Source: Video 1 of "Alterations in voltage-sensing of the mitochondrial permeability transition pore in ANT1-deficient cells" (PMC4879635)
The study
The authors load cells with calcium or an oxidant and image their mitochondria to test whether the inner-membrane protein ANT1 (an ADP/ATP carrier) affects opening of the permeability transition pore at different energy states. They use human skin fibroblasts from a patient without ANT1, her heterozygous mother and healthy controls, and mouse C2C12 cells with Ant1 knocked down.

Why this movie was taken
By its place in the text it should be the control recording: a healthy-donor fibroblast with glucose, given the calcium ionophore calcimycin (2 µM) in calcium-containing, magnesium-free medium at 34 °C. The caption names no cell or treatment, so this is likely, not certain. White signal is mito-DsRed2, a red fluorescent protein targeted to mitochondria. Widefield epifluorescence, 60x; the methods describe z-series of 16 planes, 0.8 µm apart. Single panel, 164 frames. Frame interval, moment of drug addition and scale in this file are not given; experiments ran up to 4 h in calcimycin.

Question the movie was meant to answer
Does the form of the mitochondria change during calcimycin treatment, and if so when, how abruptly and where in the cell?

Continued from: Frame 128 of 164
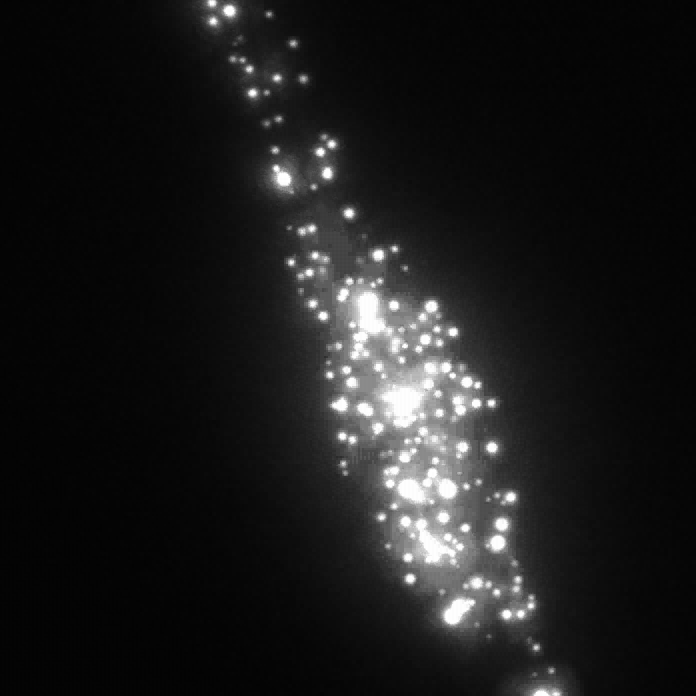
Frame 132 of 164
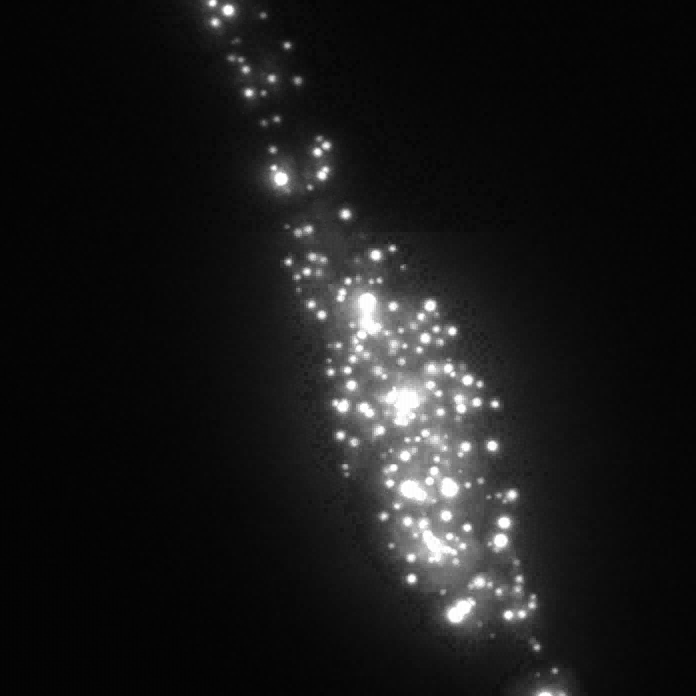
The fibroblast holds its mitochondria as stable, filled spheres, and the outward spread seen earlier has stopped. In the outer process, spheres on one flank move inward faster than those opposite, so the width there shrinks by roughly 6% from frame 128 to 132, while the larger group near the process base and the cell body change by about 1% or less. This partial reversal argues against continuous water uptake throughout the cell. Local recoil of a process losing adhesion or cytoskeletal support fits better; sideways drift alone could not change the width, though a slight tilt could contribute. Neighbours mostly keep their order, with no clear directed transport.

One elongated body in the process resolves into two touching spheres by frame 132, and the bright cluster at the near end of the cell body shows a rounded head above a narrower waist. Slight separation or rotation could explain both without new fission. No sphere clearly empties or regains a tubular form, so the matrices still retain DsRed2; whether the pores remain open cannot be told from shape.

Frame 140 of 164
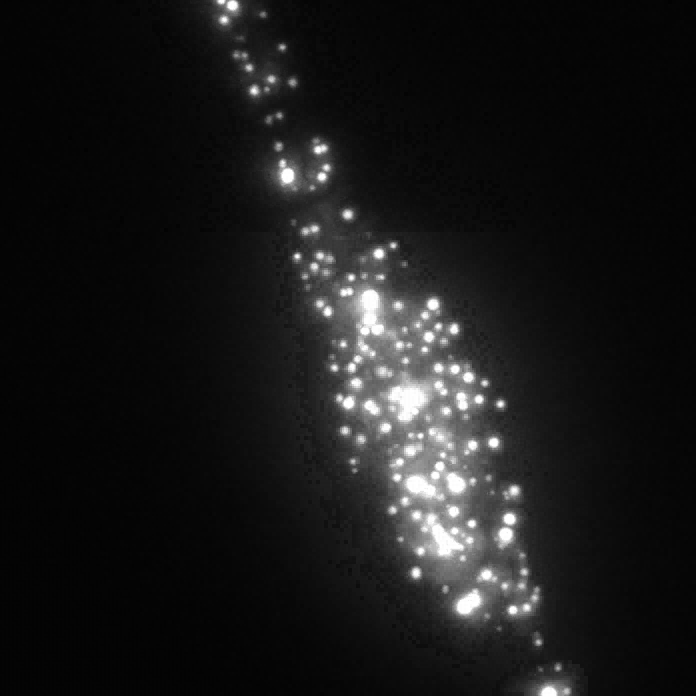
The fibroblast keeps its mitochondria as filled spheres while it draws inward across its width, most of all in its process, reversing much of the earlier spread. From frame 132 to 140, spheres on opposite flanks of the outer process approach each other by roughly a fifth, gradually, and those near the process base by about 7%. The cell body narrows less, by 2–3% in its upper and middle parts and 4–5% toward the opposite end, and the cell's length hardly changes. Both flanks of the outer process move inward, so sideways drift cannot be the cause. A process losing adhesion and rounding into a thicker cylinder would fit, as would renewed cytoskeletal contraction or local water loss; without a membrane label these cannot be separated.

The bright cluster at the near end of the cell body resolves into one large sphere with smaller ones beside it, probably as neighbours shift or rotate apart. Spheres mostly keep their order and size, and none clearly empties or becomes tubular again. The rounded form therefore outlasts the changes in cell width, although it cannot show whether the pores are still open.

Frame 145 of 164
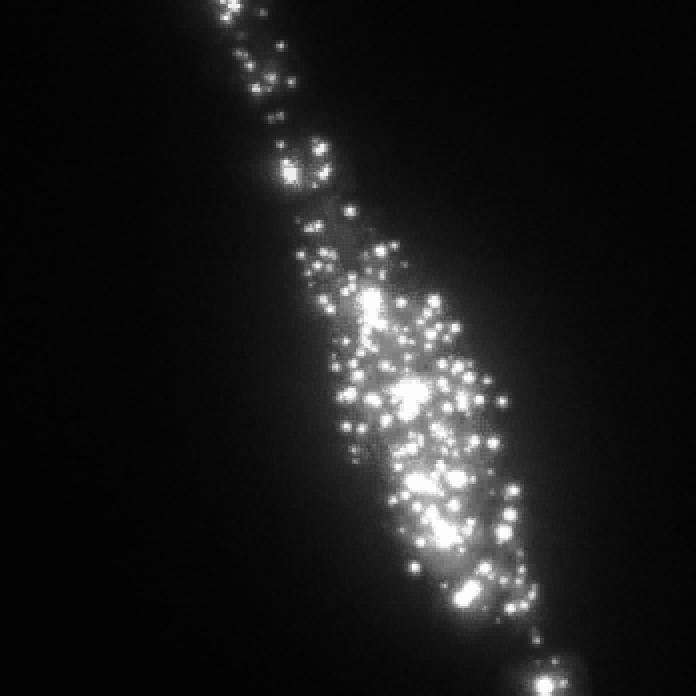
The fibroblast keeps its mitochondria as filled, separate spheres, and its slow inward movement continues. From frame 140 to 145, spheres on opposite flanks approach by roughly 8% in the outer process, about 3% near the process base and 1–3% along the cell body. The outer process is slowing, but averaged over the cell the narrowing runs at nearly the same pace as before. Spheres at the two ends also come slightly closer, shortening the visible cell by about 1%.

A steady, small change in both directions fits weakening adhesion under residual cortical tension, or slow water loss, better than a single recoil that is already spent. The blocky outlines and apparent merging at frame 145 come from a compression refresh, so they are not evidence of fusion or rupture. Neighbours keep their order and no tubule reforms. That fits mitochondria without effective motor transport or fusion, although shape alone cannot show whether voltage has returned.

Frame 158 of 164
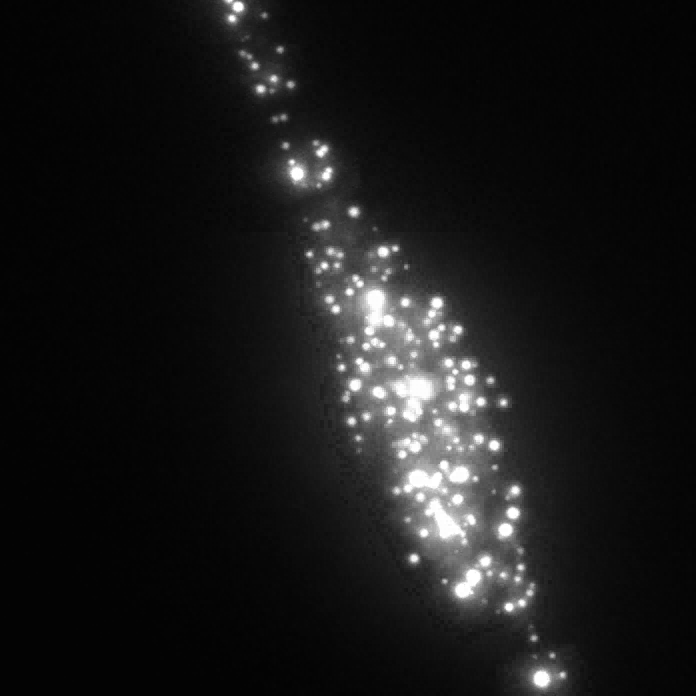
The fibroblast keeps drawing itself inward while its mitochondria remain filled, rounded and unable to rebuild a network. From frame 145 to 158, spheres on opposite flanks approach each other by about 15% in the outer process and 8% near its base, and by 3–4% along the cell body. The movement is slow but steady.

The visible cell also shortens by about 1–2%, which fits slight retraction. One flank travels farther than the other, but the whole cell drifts sideways at the same time, so this does not show that adhesion is failing on one side. Spheres on the two flanks also slide a little lengthwise past each other, as a slight rolling or twisting of the cell would cause. Residual cortical tension with weakening adhesion remains a probable cause of the narrowing.

The bright pair near the end opposite the process resolves into two touching spheres, probably by shifting slightly apart. No sphere visibly empties or elongates, so DsRed2-containing matrices persist, but recovery of voltage or pore closure cannot be judged.

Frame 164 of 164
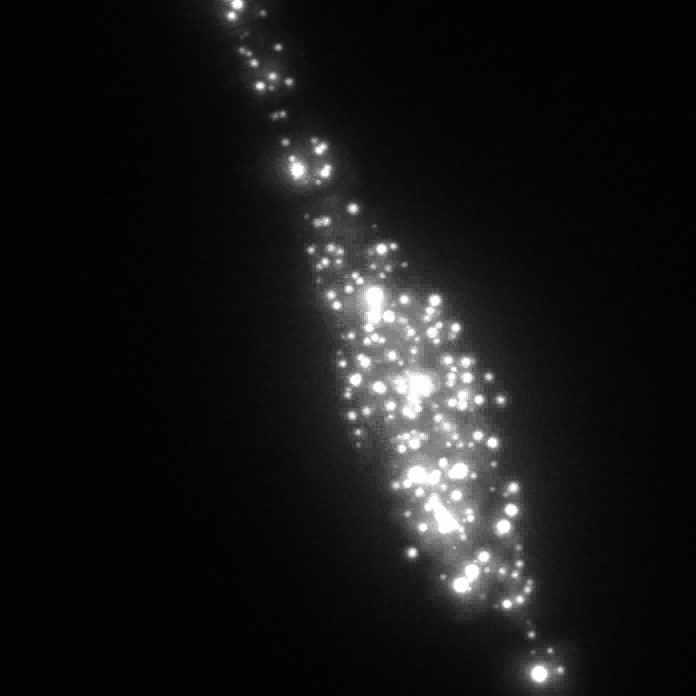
The fibroblast ends the recording with its mitochondria still filled, separate spheres, while its body keeps narrowing at much the same slow pace. From frame 158 to 164, spheres on opposite flanks approach by about 4% in the process, 3% in the upper body and 2% in the middle. Nearly all spheres also shift together toward the process, including those at its outer end, so drift dominates the lengthwise movement; the remaining shortening is under half a percent. Since frame 128 the cell has given back most of the width it gained around the conversion. Residual cortical tension with weakening adhesion still fits the narrowing best.

No tubule reforms and no sphere visibly empties; the haze around them changes in a step with a compression refresh and is not evidence of DsRed2 release. Across the movie, local curling, occasional fission and a slow narrowing of the cell preceded an abrupt, staggered, nearly cell-wide conversion to beads between frames 112 and 119, which finished rounding by 123, with no recovery afterward. That is consistent with calcium-driven permeability transition, but form alone cannot prove matrix swelling, pore opening, lasting voltage loss or a role for ANT1.

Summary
Fibroblasts keep mitochondria as tubules along microtubules, balancing fusion, fission and transport, while the respiratory chain maintains the inner-membrane voltage that drives ATP synthesis and calcium uptake. Mito-DsRed2 shows matrix form, not voltage or calcium. From frame 1 to 112 this cell's resolvable network stayed largely tubular. Single mitochondria moved, broke, shortened or curled into hollow rings, so remodelling was local, while the cell body slowly narrowed by roughly 15% with little change in length. At frame 113 threads began turning into filled beads; about a quarter of the conversion was done at 114, half by 116, and almost every resolvable mitochondrion by 118–119. Rounding finished around 123. Calcium overload probably opened the permeability transition pore, but drawing up of threads, fission or pearling may account for much of the shape, since beads did not measurably grow afterward. After the conversion, from frame 121 to 125, the cell widened, by roughly 15% in the body and more in the process, then narrowed again to the end, probably as contraction, adhesion and cytoskeletal support changed. Spheres retained DsRed2 and none visibly regained tubular form. Real time is unavailable because the frame interval is not given.

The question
Yes: mitochondria change from tubules to separate spheres. Frame 112 is still tubular, frames 113–114 show the first beads at separate sites, and nearly all are converted by 119. The change takes six or seven of 164 frames, and individual tubules switch within one or two. It begins in the process and along one flank, reaches the opposite flank within a few frames, and forms no clear wave. Rounded bodies emerge at the edges of the bright centre, but saturation hides its core. The movie answers form, abruptness and peripheral location clearly, but timing only in frames: delay after calcimycin is unknown. It cannot prove pore opening or test ANT1.

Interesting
One thread often became several beads, yet a thin loop near the process base gathered within one frame into one large and one small bead while keeping about the same total DsRed2 signal. Threads therefore seem to be drawn up, and swelling is not needed to explain the beads' greater width. A calcium-triggered, Miro1-dependent and Drp1-independent shape change (PMC6798875) is a real alternative to the pore. I am fairly sure of the beading, unsure of swelling and separation. Photoactivating matrix GFP in one bead, electron microscopy, and Drp1 or Miro1 loss would test this.

Neighbouring mitochondria switched at different frames: the long flank tubule and a thin loop near the process base lagged. They could differ in calcium load, voltage or threshold. The delay is clear, its cause is not. Matrix calcium and voltage sensors, imaged faster with and without cyclosporin A, could separate these.

The cell narrowed slowly before conversion, held its width while nearly all threads beaded, widened abruptly a few frames later, then narrowed again, while spheres mostly kept their order. Falling ATP might have relaxed a calcium-driven contraction or disturbed volume control and adhesion, but calcium could act directly and rolling could contribute. I am fairly sure of the movement, unsure of its cause. A membrane label, ATP sensor, adhesion imaging and myosin inhibition would help.

